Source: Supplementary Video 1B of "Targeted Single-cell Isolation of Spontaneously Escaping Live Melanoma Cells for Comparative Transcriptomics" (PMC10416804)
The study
The authors grow spheroids of human metastatic melanoma cells (WM983c-D2, a clonal line expressing the photoconvertible fluorescent protein Dendra2), embed them in a 3D collagen matrix, image them by confocal microscopy over days, and compare cells in the mass with cells leaving it or away from it. They also test drugs on the spheroids.

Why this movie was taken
It is the treated example in a drug test; a vehicle (water) spheroid is in a separate movie. Naltrindole, a selective antagonist of the delta opioid receptor (OPRD1), was added at 15 µmol/L after the day 0 image. Single panel. Cyan is presumably unconverted Dendra2, marking all the melanoma cells; the collagen is not labelled. Each frame is probably a maximum intensity projection of a confocal z-stack (10x objective) covering about half of the spheroid. One frame per day, 8 frames; the number at top left is the day (0 to 7). The caption calls it days post-implantation, but the text puts implantation on the day before day 0. Scale bar 200 µm.

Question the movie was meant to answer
How do the size and outline of the spheroid, and the cells around it, behave over a week with naltrindole present?

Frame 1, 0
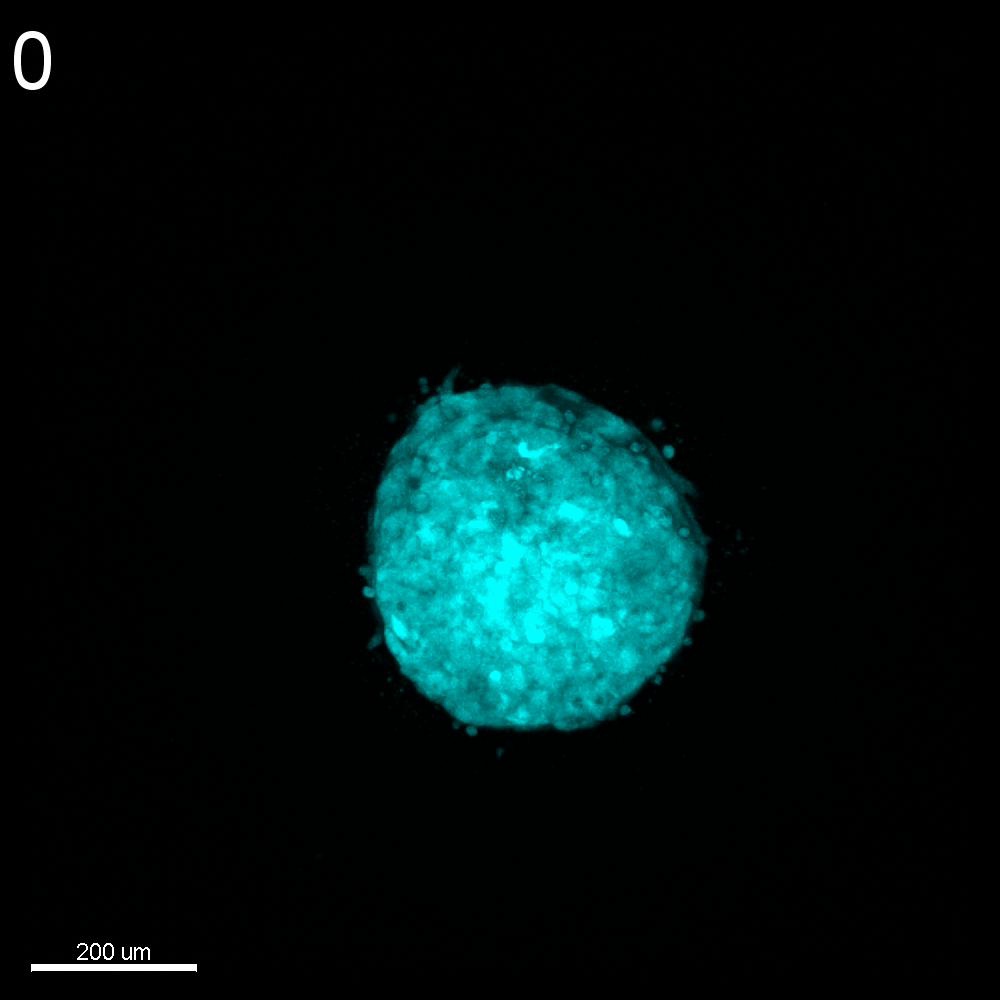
Melanoma cells here are packed into a spheroid about 400 µm across, a small stand-in for a metastatic nodule, set in collagen that we cannot see. In spheroids like this, cell-cell adhesion and cortical tension hold the mass round while proliferation, usually strongest near the nutrient-rich rim, enlarges it. Cells leave by gripping collagen through integrins, pulling with actomyosin, and squeezing through or digesting the matrix. The experiment asks whether blocking OPRD1, a Gi-coupled opioid receptor, alters growth or escape. At 15 µmol/L, naltrindole is far above its nanomolar affinity for the receptor, so off-target effects are possible.

This is the baseline, imaged before the drug went in. The spheroid is compact and nearly round, and flattened cells along its edge form a smooth boundary, which fits strong cohesion. Invasion has barely begun: only a few short, pointed processes reach outward from the rim, probably the first cells probing the collagen. Small round bodies sit on or just outside the surface; lacking protrusions, they are more likely loosely attached, shed or dying cells than invaders. Dendra2 fills cells throughout the mass, unevenly, reflecting differing expression and overlap of cells in the projection, so brightness alone does not report viability.

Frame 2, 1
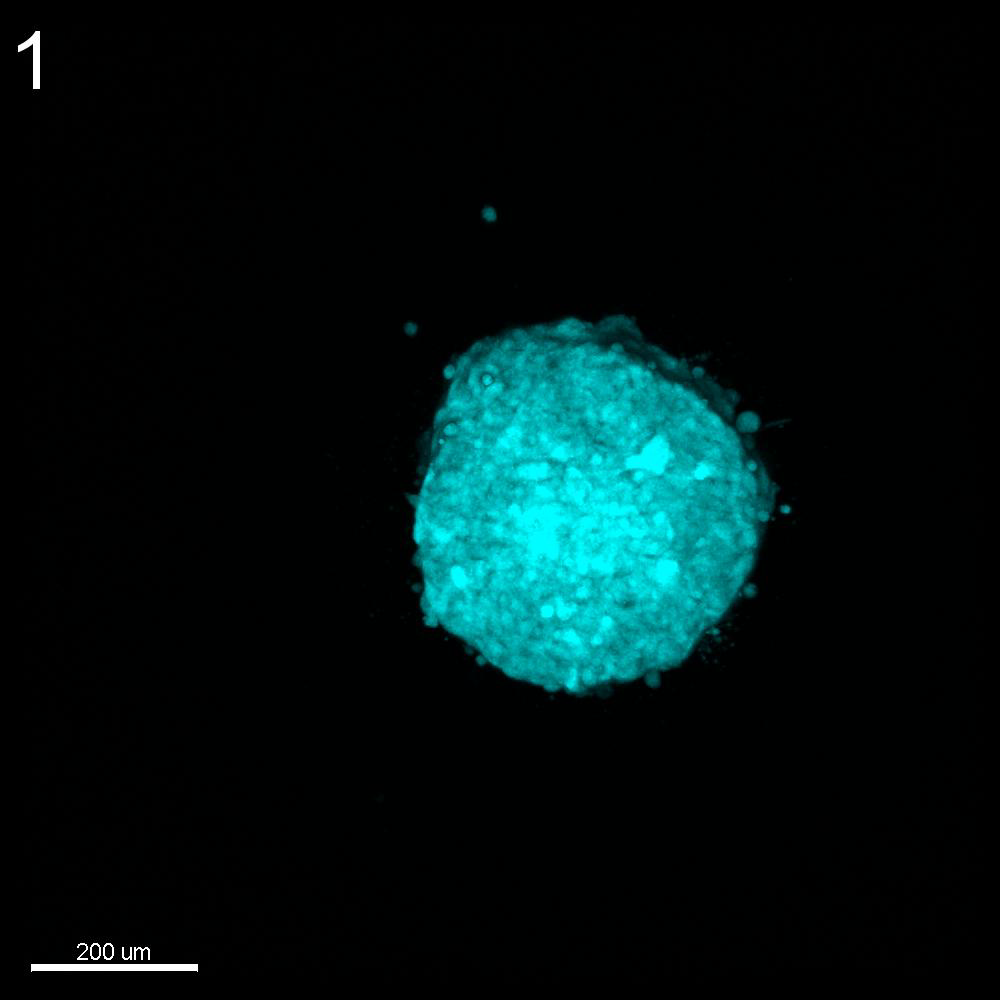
The melanoma mass stays cohesive and grows slightly through the first day in naltrindole. It is about 5% wider, probably from continuing division, though slight flattening or spreading could contribute, so the drug has not visibly stopped growth or caused collapse. The vehicle spheroid, smaller at the start, widens about 8% over the same day, so any early restraint is slight. The surface layer here is less smooth: rounded cells bulge from the rim where flattened cells made a cleaner boundary, perhaps because they are loosening their contacts, rounding up to divide, or dying.

Two round, Dendra2-positive cells now lie alone, roughly 65 and 140 µm beyond the rim, where none was visible before. About 6 µm per hour would cover the longer distance, a plausible pace for melanoma cells, and their shape would fit amoeboid movement. With one image a day, though, their path is unseen, and they may have been shed earlier or lain outside the imaged depth. Pointed processes remain short and few, so invasion by elongated cells has barely advanced. The vehicle spheroid has no lone cell this far out on day 1, so naltrindole has not prevented these first departures.

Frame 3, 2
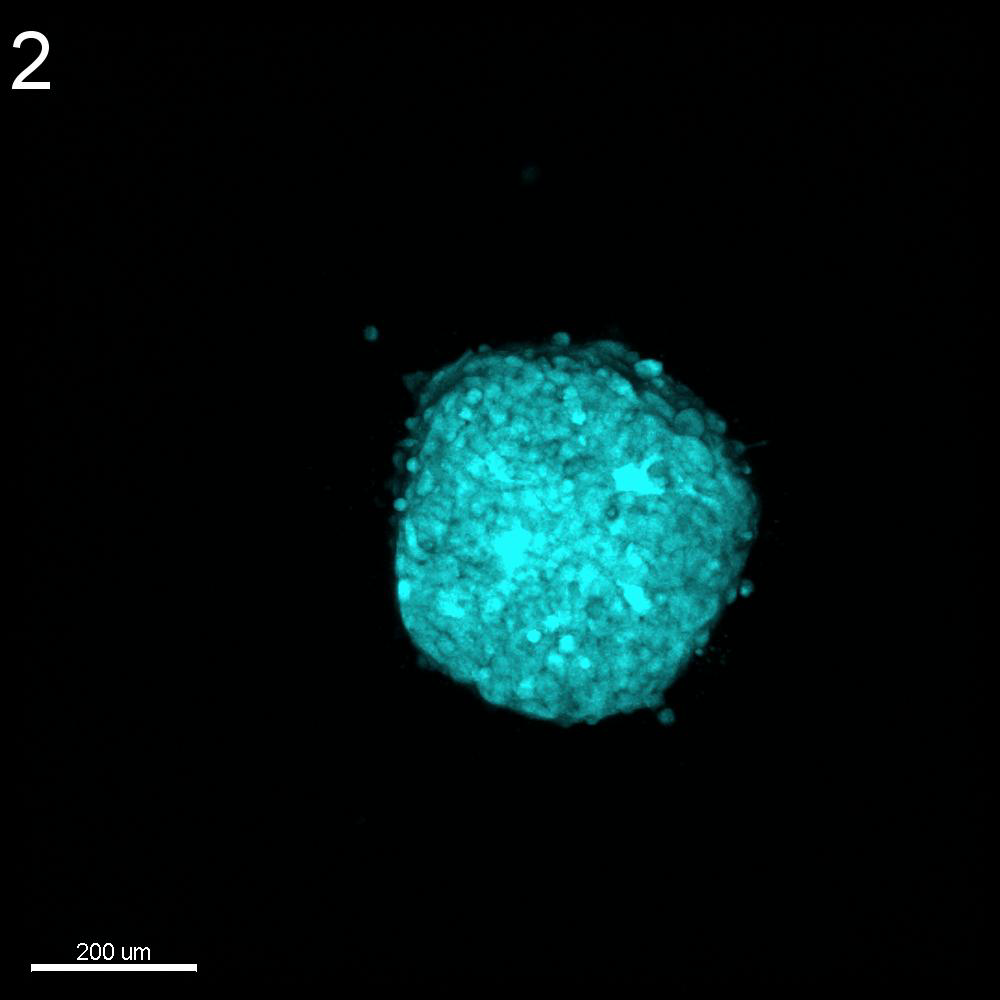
The melanoma mass is widening more slowly, gaining only about 1-3% in diameter over this day, close to measuring error, while the vehicle spheroid gains nearly 8%. Division may have slowed here or may be offset by cell loss, and the first day's gain may partly have been spreading. The spheroid stays cohesive, so there is no sign of collapse.

Its surface is becoming more cobbled on one shoulder, where swollen bodies up to about 35 µm bulge. These could be mitotic or enlarged polyploid cells, or cells swelling before death; sharper focus may add to the effect. One strongly Dendra2-expressing patch, already angular, now forks into pointed arms around a dim, round neighbour, so some cells within the mass are still remodelling their shape.

The nearer isolated cell lies about 90 µm beyond the rim, some 35 µm farther from the mass centre, which favours migration over passive shedding. The farther one lies about 200 µm out, but it is more than fourfold fainter and displaced about 100 µm, much of it sideways. That would need over 4 µm per hour, so it may be a fast cell leaving the imaged depth, or a different cell. Pointed processes at the rim remain few and short, with no invading strands.

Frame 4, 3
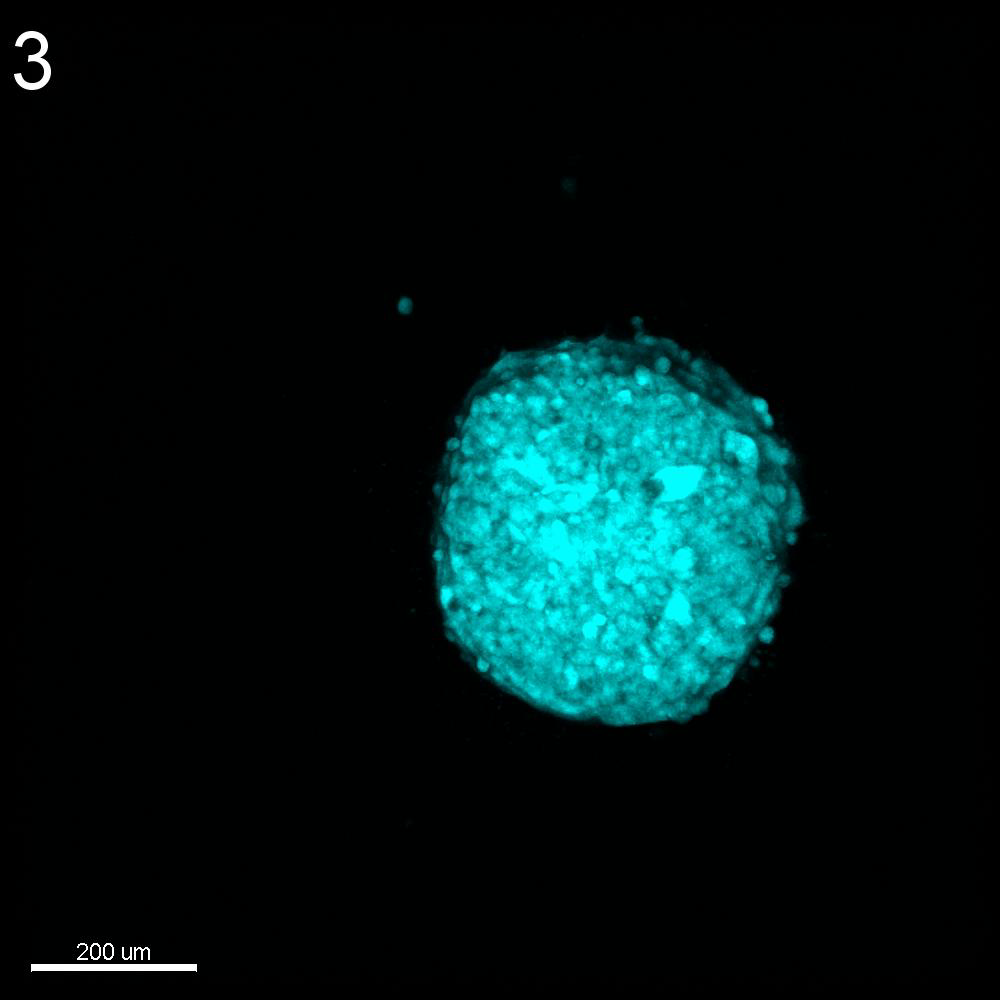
The melanoma mass remains cohesive and nearly static, widening only about 2%, again within error, so any division is still roughly balanced by loss or compaction. Its edge is remodelling: several loosely attached round cells and the thin process at one side are gone, and flattened cells line much of the rim, so the cobbling has not simply progressed. No invading strands have formed.

The nearer isolated cell lies about 30 µm farther out relative to the spheroid, an average net pace just over 1 µm per hour, probably slow migration. The fainter, farther cell has not advanced and may sit slightly closer, so the earlier suggestion of outward migration is weaker for that cell.

The strongly Dendra2-expressing patch has withdrawn its arms into a compact wedge, showing live-like shape change. A swollen shoulder body has become a brighter crescent around a dim centre, perhaps a vacuolated cell or one wrapped around another. The grainier interior could reflect cell rounding or death, but this marker cannot tell.

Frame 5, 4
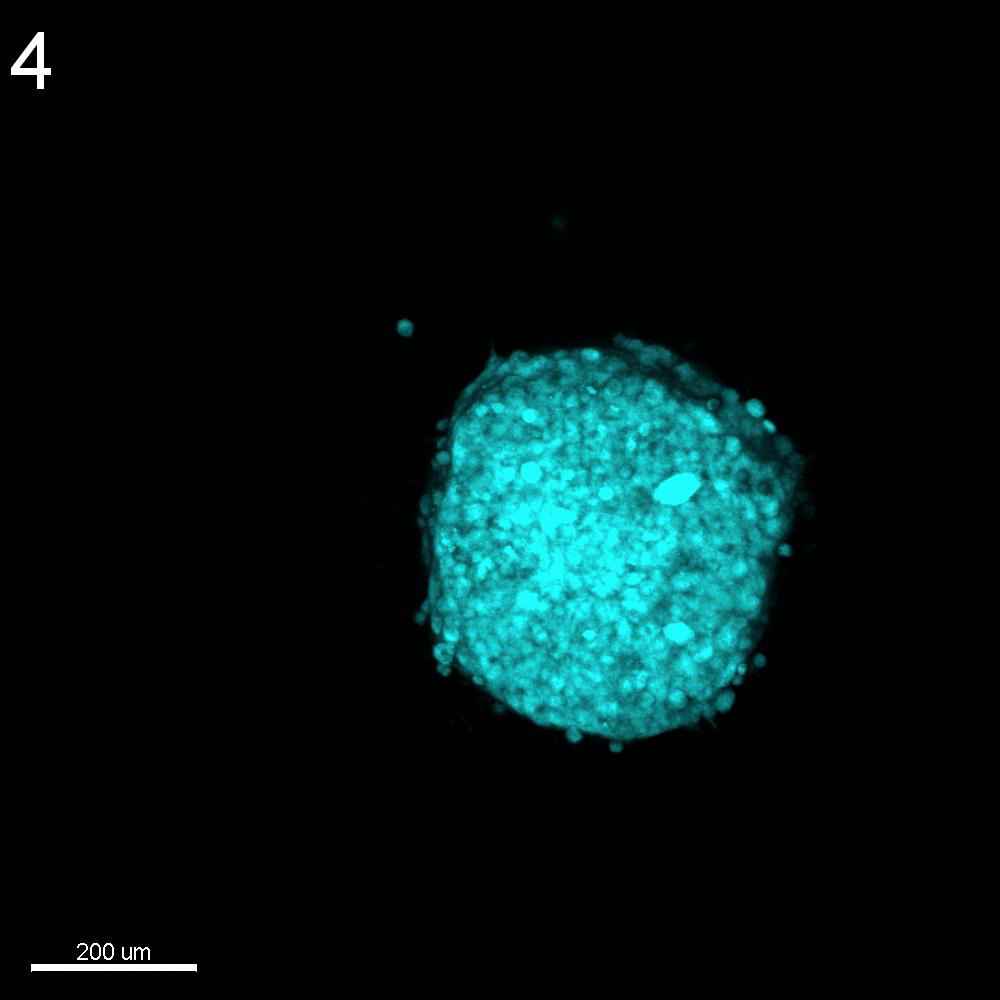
The melanoma mass remains cohesive, with no more than about 2% further widening, within error, and no invading strands. The vehicle spheroid has by now released more than a dozen single cells and pushed out lobes, so escape in naltrindole is clearly sparser in this pair. Rounded cells again stud much of the treated edge, especially the lower half, where flattened cells made a cleaner boundary a day ago. Surface contacts may be loosening in some cells, but division or death could also round them.

Cells are still gripping something: the outline has straighter sides, and short spikes project from the upper shoulder and lower edge, probably through adhesion to collagen.

Both isolated cells now lie closer to the spheroid, the nearer by roughly 15-20 µm and the fainter by about 30 µm. The mass could be pulling in collagen that carries them, but a faint speck far out on the opposite side keeps its distance, so any such pull is local; cell migration is also possible. The earlier case for outward migration therefore weakens for the nearer cell too.

Two strongly Dendra2-expressing bodies have changed from angular to smooth ovals. The larger, about 55 µm long, may be an enlarged cell or a fused-looking cluster; withdrawn protrusions alone do not indicate death.

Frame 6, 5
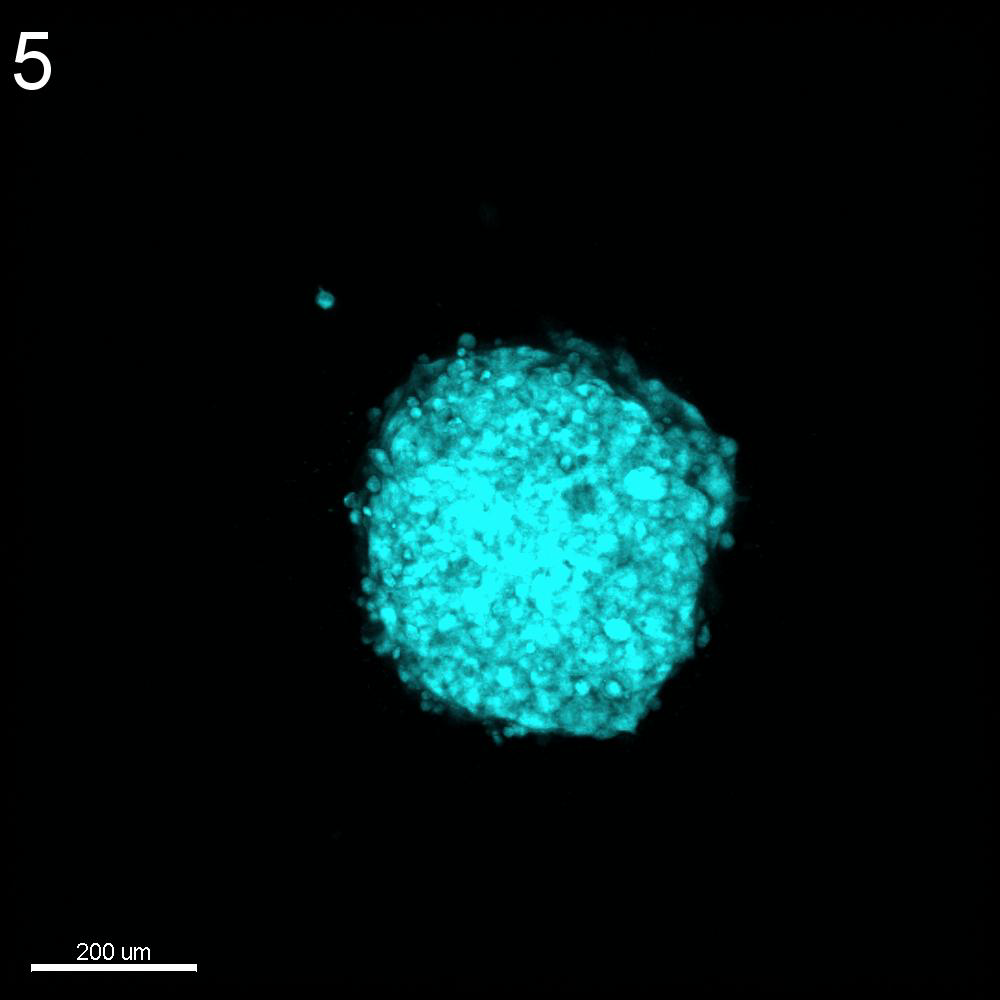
The melanoma mass stays cohesive and essentially the same width, within about 1-2%, with no invading strands, so division and loss still seem balanced after five days of naltrindole. The brighter, merged interior could reflect more Dendra2 or a change in focus or exposure, and says little about viability.

The nearer isolated cell lies roughly 35 µm farther out relative to the spheroid and bears a small pointed protrusion, favouring a live, migrating cell. It has also been getting larger and brighter since day 1, from about 14 to 18 µm wide, so it may be growing, or rising into better focus. The fainter one moved out by only about 10 µm, close to error. The two no longer move together, so gel deformation alone does not explain this day's motion.

Cells also rearrange inside the mass: the larger Dendra2-bright body, now rounder, sits about 35 µm nearer the rim, separating from a dim gap that has stayed in place beside it since day 3, while the smaller one barely shifts relative to the mass. This suggests local movement rather than whole-spheroid rotation. At the rim, the upper spike is gone, one lower corner has sharpened, probably where cells pull on collagen, and rounded cells still stud the edge.

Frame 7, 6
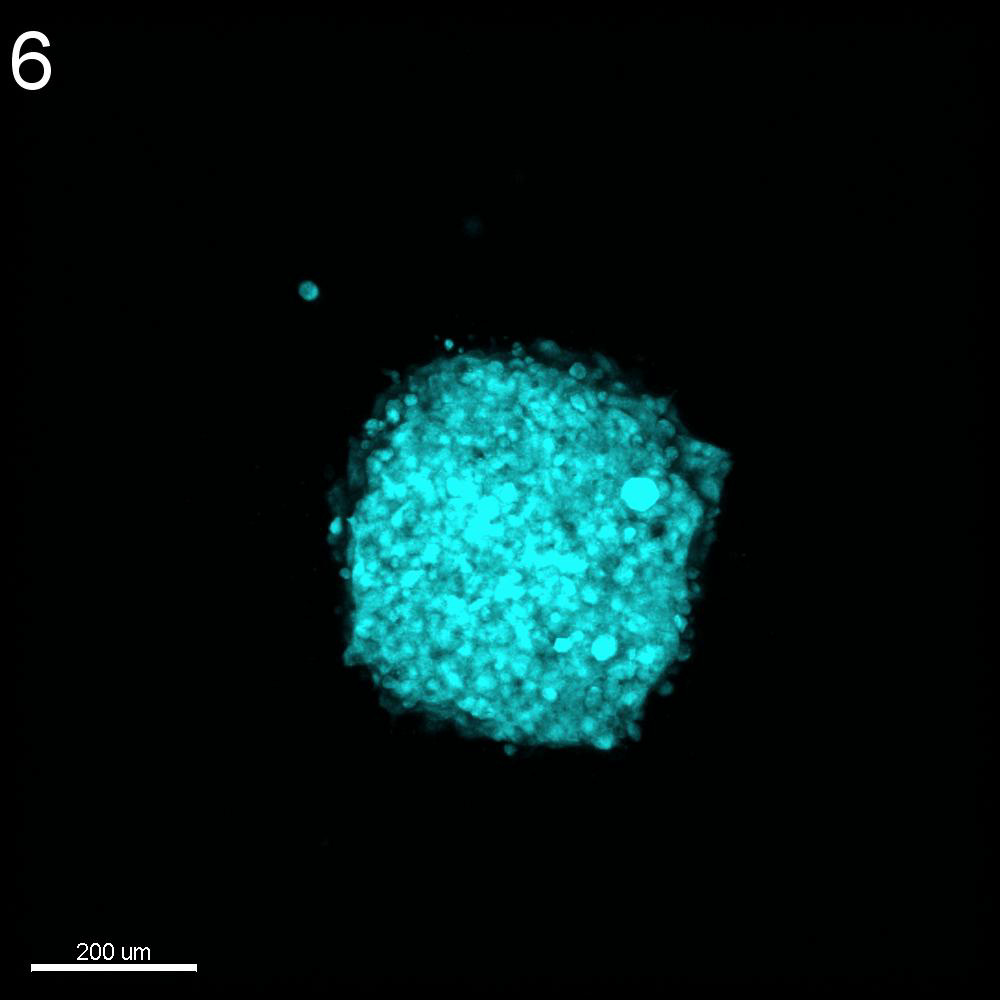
The melanoma mass still neither expands clearly nor sends out strands, but its surface cells are pulling it into a more angular outline. On the upper shoulder, where rounded cells bulged a day ago, a thin flap now ends in a sharp corner with a spike nearby, and the opposite flank has gained a pointed corner. This fits cells spreading and pulling on collagen, so naltrindole has not abolished adhesion or shape change. Meanwhile the lower corner has blunted and rounded cells sit there, so these contacts come and go.

The nearer isolated cell has lost its protrusion and rounded up, yet lies about 15-20 µm farther out relative to the mass, compatible with slow amoeboid migration; it is now about 21 µm wide. The fainter one has barely moved relative to it. A third body, barely detectable, now lies about 200 µm beyond the rim, past the fainter cell, perhaps another escaped cell at the edge of the imaged depth.

The larger Dendra2-bright body shifts another 15 µm or so toward the rim, and both bright bodies are now nearly round, perhaps from cortical tension or swelling. The dim gap has closed, by rearrangement or overlap, and the bright, merged interior did not persist.

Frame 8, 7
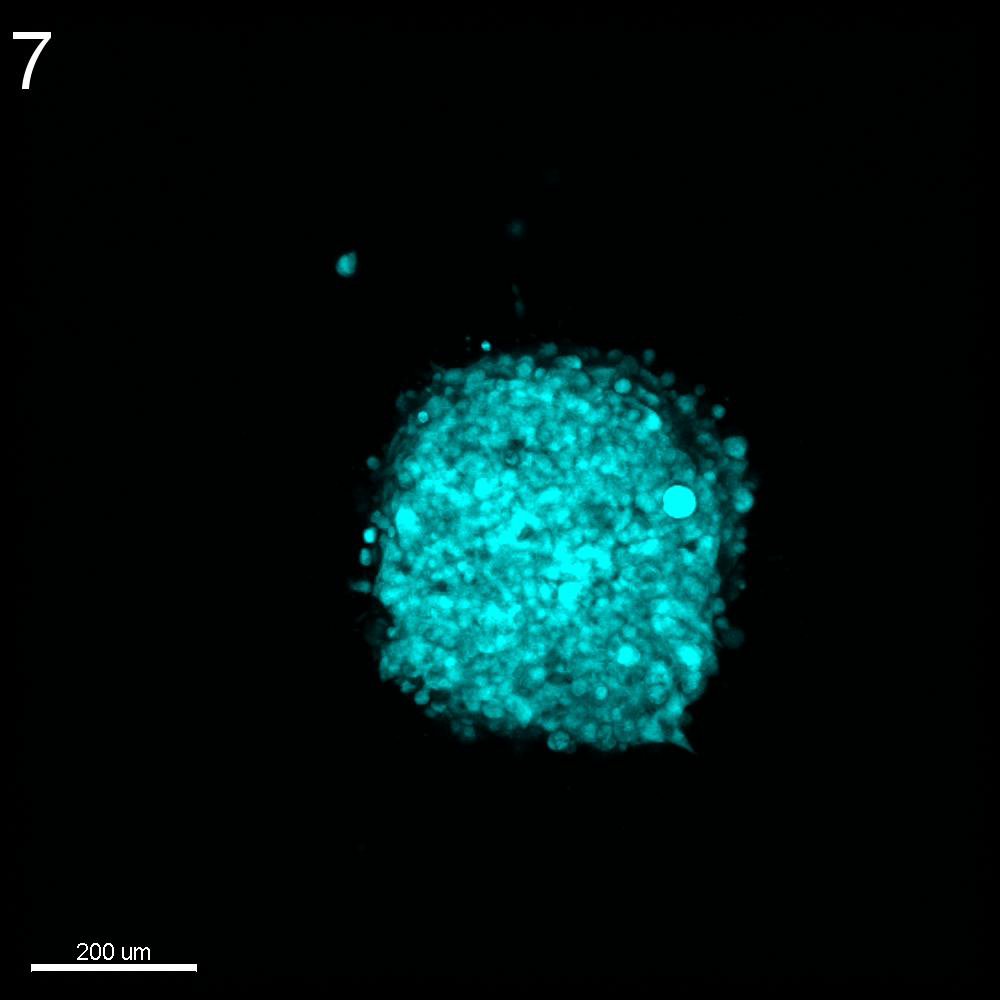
The melanoma mass ends its week with naltrindole still cohesive and no wider, about 12% wider than on day 0, with roughly two thirds of that gained by day 2. No invading strands formed. The vehicle spheroid widens about 40% over the same week and is ringed by about 40 detached cells, so growth and escape are both lower here, as the drug could produce. In breast cancer cells, naltrindole abolished opioid-stimulated migration, and the opioid did not change proliferation [PMC7815495], so the growth difference could have another target.

Surface cells have rounded up again. The thin flap on the upper shoulder has gone, and round cells, some about 30 µm wide, stud that side, several apparently separate from the mass. They may be loosening, dividing or dying. A sharp spike has returned at the lower corner, so some cells probably still grip collagen.

The nearer isolated cell has regained a pointed end and lies about 25-30 µm farther out relative to the mass, while the fainter one keeps pace with it. This difference strengthens the case for active, slow migration. A faint elongated body now lies about 60 µm beyond the rim, possibly an escaping cell, though it could be debris or newly in focus.

The larger Dendra2-bright body is now almost perfectly spherical, suggesting tension or swelling.

